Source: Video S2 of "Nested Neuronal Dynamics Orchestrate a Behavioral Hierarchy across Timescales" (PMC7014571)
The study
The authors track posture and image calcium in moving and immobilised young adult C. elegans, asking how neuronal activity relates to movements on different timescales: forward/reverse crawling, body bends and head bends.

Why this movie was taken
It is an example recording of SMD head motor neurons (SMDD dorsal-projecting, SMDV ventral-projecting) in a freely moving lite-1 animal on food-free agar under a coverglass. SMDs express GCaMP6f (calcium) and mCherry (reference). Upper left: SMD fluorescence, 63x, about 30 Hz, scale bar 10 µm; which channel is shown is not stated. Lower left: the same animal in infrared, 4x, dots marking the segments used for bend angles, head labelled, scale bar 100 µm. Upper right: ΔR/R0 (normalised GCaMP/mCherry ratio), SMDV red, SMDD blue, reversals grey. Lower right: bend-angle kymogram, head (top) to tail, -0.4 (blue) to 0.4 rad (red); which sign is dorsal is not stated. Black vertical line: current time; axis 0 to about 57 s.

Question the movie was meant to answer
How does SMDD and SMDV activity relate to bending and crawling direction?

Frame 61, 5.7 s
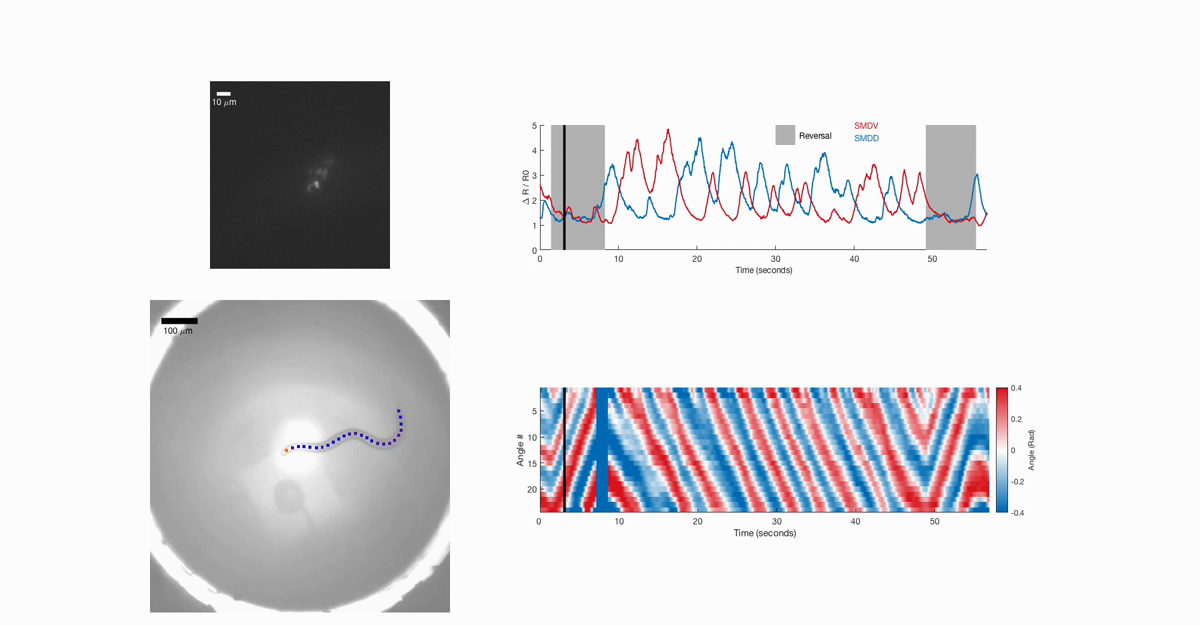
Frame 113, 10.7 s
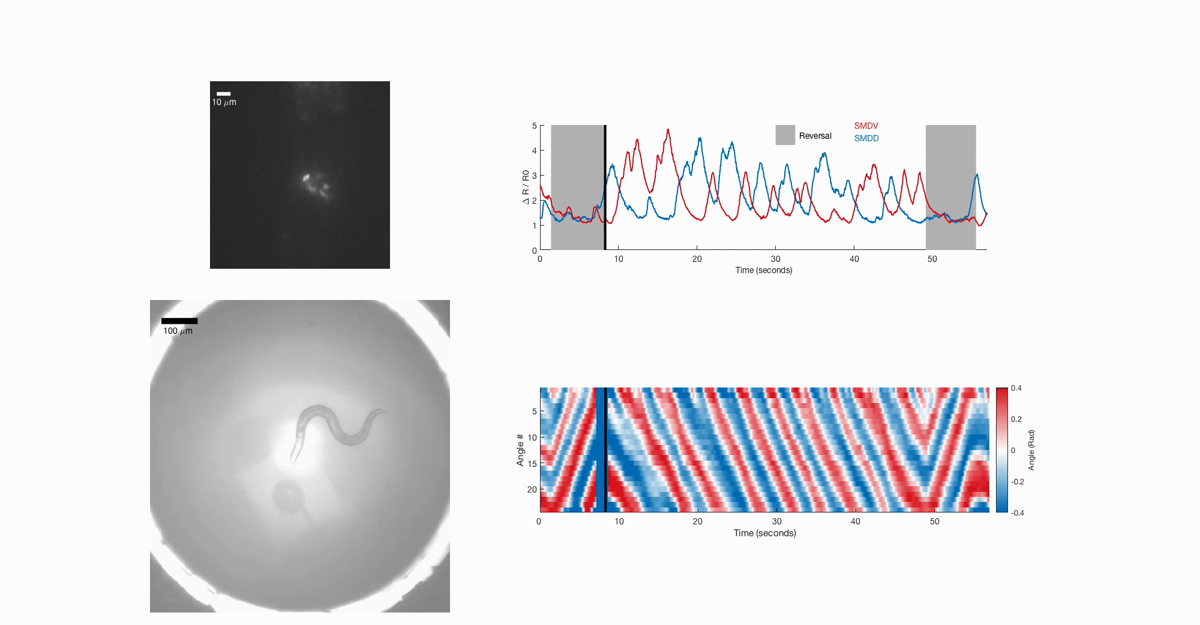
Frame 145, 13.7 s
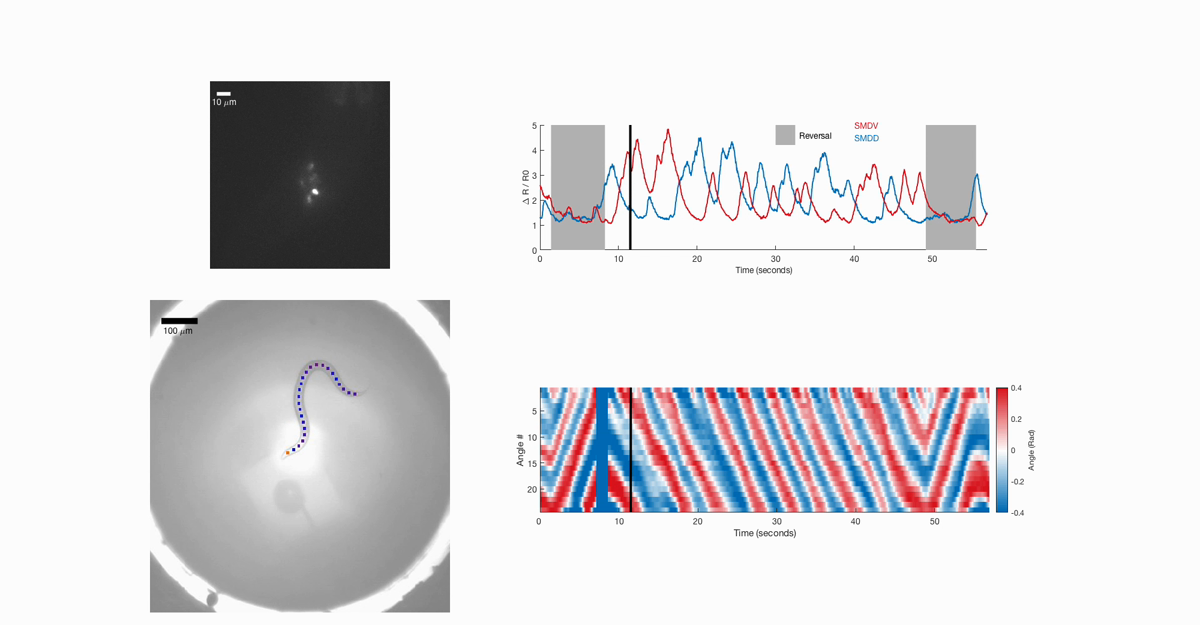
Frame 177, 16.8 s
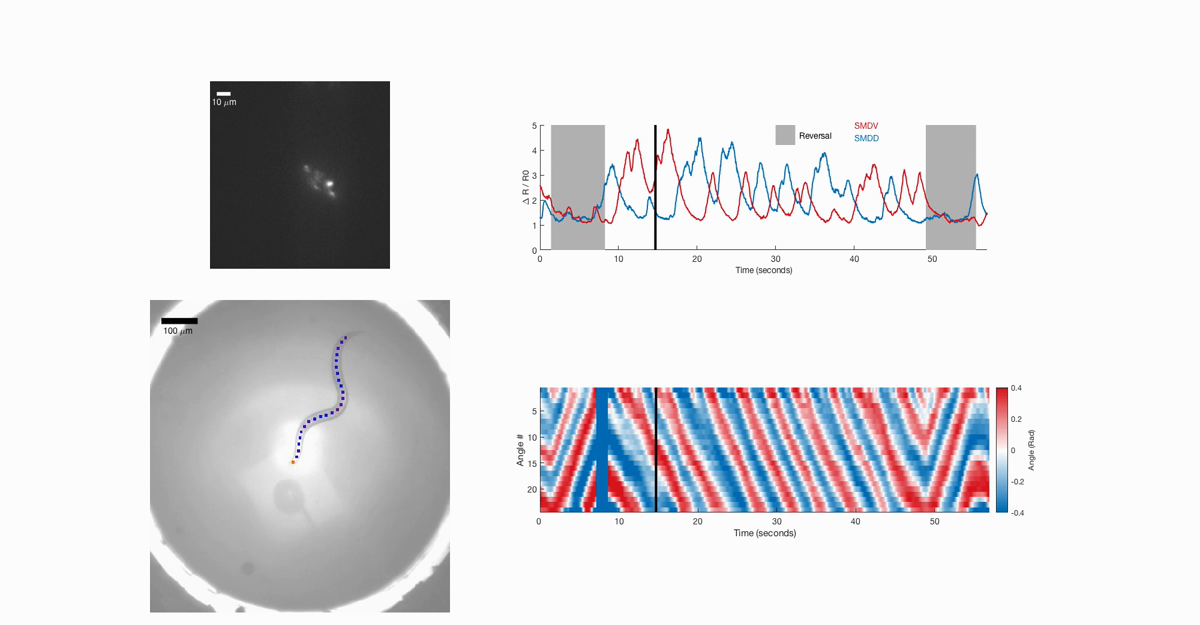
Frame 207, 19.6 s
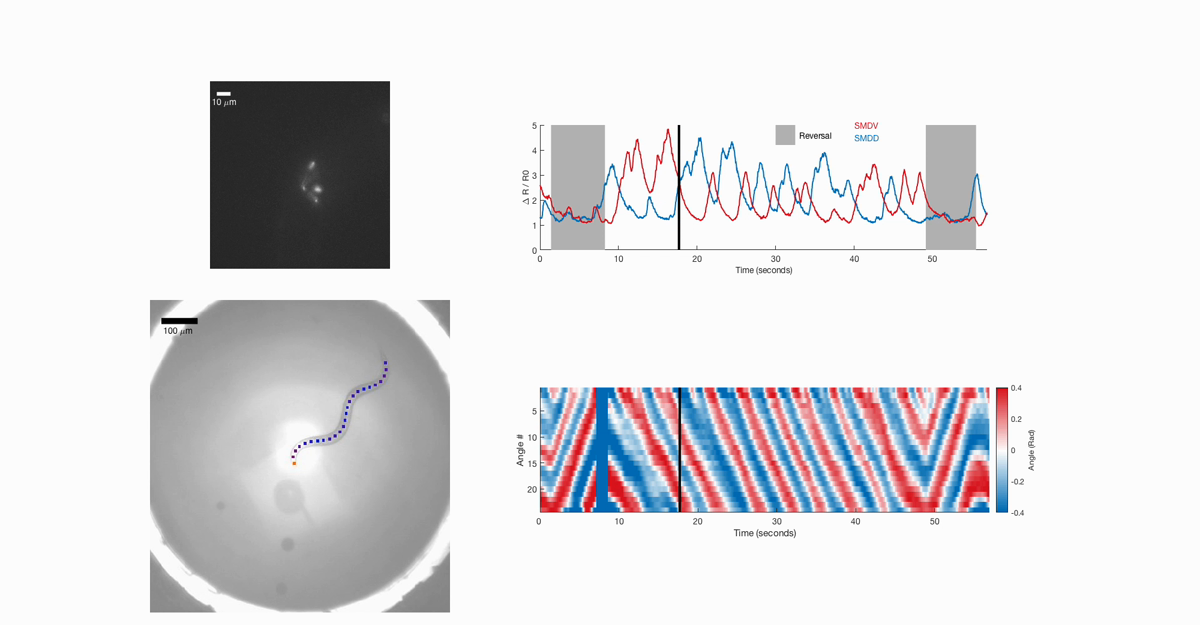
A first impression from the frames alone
SMDD returns alone about a second before reversal is scored as over, as the backward wave stalls. Seen: in both reversals SMDD leaves its floor while the animal is still scored as reversing and SMDV is flat or falling. The headward wave slows over the same second. In the second reversal the tip is still hooked to the SMDV side when SMDD rises. Inference: reversal exit may be a distinct network phase that recruits one SMD class, possibly to set up a dorsal turn, rather than passive release of both. Alternatives: the scoring threshold lags the true switch, or neck posture at exit decides which class fires. Two exits cannot establish a dorsal preference, and tracking fails around the first exit.

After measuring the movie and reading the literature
Dorsal head-bending neurons switch on before reversals end
In both reversals of this worm, the neurons for dorsal head bends began rising 0.6 to 1.3 seconds before backing up was scored as over, a rise in one of two opposing neuron classes that the source paper had already averaged over 151 reversal ends and linked to the coming turn.

Two tests the claim needs could not be fully made. Exit from the first reversal cannot be timed from the body wave, because tracking is lost from about 7.1 to 8.5 s; the solid blue stripe is missing data, black in Fig 5C. And nothing in this movie tests cause.

What is seen: SMDD, the dorsal-projecting head motor neuron class, rises before the scored end in 2 of 2 reversals, by 0.6-1.3 s depending on threshold in the first and 0.7-0.95 s in the second. One cell body brightens at each exit. SMDD rises alone in only 1 of 2. In the first exit SMDV makes a small bump slightly earlier, to about 1.7, similar to its bump earlier in that reversal, and then falls.

Is the scored end late? Reversals were marked by eye. In the second exit the backward wave reaches zero at 55.4-55.8 s in all nine analysis settings, against a label of 55.42 s, so SMDD leads real zero velocity there, 1 of 1 measurable. The label is not always this good: at that reversal's start it lags by 0.3-0.6 s. The wave is at half speed just as SMDD rises, so which comes first is unresolved. I withdraw my earlier statement that slowing precedes SMDD by a second.

Posture alone does not explain the rise. The neck is dorsal at the second exit, but three earlier dorsal neck episodes during reversal had SMDD at most 1.64, against 2.95 at exit. The sample is three episodes in one animal.

The paper already reports this. Its text describes reliable SMD peaks at reverse-to-forward transitions, SMDD for dorsal and SMDV for ventral turns. Fig S5E, averaging 55 dorsal and 96 ventral exits in 11 animals, shows the rise beginning about a second before reversal end with the other class flat. Fig S5K shows it in immobilised worms, 64 and 158 transitions, and Fig 8B draws it in the model. SMD silencing prolongs reversals and reduces large turns. A dorsal preference is excluded by the counts. The first reader's core inference, active recruitment of one class for the coming turn, is the authors' own hypothesis; that the rise triggers the exit is supported by silencing, not by this movie.

A later paper (PMC13246447) models SAA and RMD ramping during the reversal and then activating SMDD or SMDV. Figs 1, 4, S1, S4 and S8 were not opened. What remains new is one exit aligned to wave velocity, which changes no conclusion.

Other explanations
1. The manual label lags the true switch (0.05 as full explanation of exit 2; open for exit 1). Exit 2: zero velocity 55.4-55.8 s against label 55.42 s. But the label did lag by 0.3-0.6 s at the start of the same reversal, so lag of that size in exit 1 could remove much of its lead.
2. Neck posture chooses the class (0.2 as contributor, 0.05 alone). For: the neck is dorsal at exit 2, and reversal SMD peaks have phase preference (Fig 5G). Against: 3 earlier dorsal neck episodes within the reversals (peak 0.18-0.26 rad) had SMDD at most 1.64, against 2.95 at exit (0.29 rad); the choice also occurs in immobilised worms (Fig S5K).
3. Ordinary small SMD fluctuation within reversal: explains the SMDV bump in exit 1 (a similar head-ventral episode at 3.7-4.3 s reached 1.69), but not SMDD at 2.5-2.7 (0.05).
4. Motion, focus or ratio artefact (0.03): plotted signal is GCaMP/mCherry and SMDV does not follow it. The tracking gap concerns posture and leaves the ratio plotted.
5. Passive release of both classes, for example as AIB falls (0.05 alone): both should stay up; SMDV falls in exit 1 and is flat in exit 2. Release plus mutual inhibition is untested.
6. A dorsal preference at exit (0.01): 55 dorsal vs 96 ventral events in S5E.

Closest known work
Nearest: PMC7014571 (source, opened). Same class-specific rise starting about 1 s before reversal end, in 151 events. It differs only in using a manual label and averages. Left as new: one exit aligned to wave velocity, with no change to the conclusion.
PMC13246447 (opened in passages): SMDV active in turns, higher in ventral turns; authors' model has SAA and RMD ramping in the reversal and then activating SMDD or SMDV. It covers the 'distinct exit sequence' idea; the passages read do not give SMDD onset before reversal end.
PMC13661047 (opened in passages): SMDD and SMDV clusters in restrained worms; no reversal-end timing in the passages read.
PMC10617738 (opened): no match for SMDD or SMDV. Other search hits were read as openings only.

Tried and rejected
Label lag as full explanation: rejected for exit 2, untestable for exit 1. Whole-body dorsal bend at about 7-8.5 s: rejected, missing data. Dorsal preference: rejected by event counts. Dorsal neck posture alone: not sufficient in 3 of 3 earlier episodes. My own earlier statement that the wave slows about 1 s before SMDD: withdrawn after recalibration, since half-speed coincides with onset. First raw-intensity run used a wrong crop, redone in a check. First recalibration ran out of memory, redone in a check. Wave speeds at about 6.8-9.2 s are invalid (tracking gap) and unused.

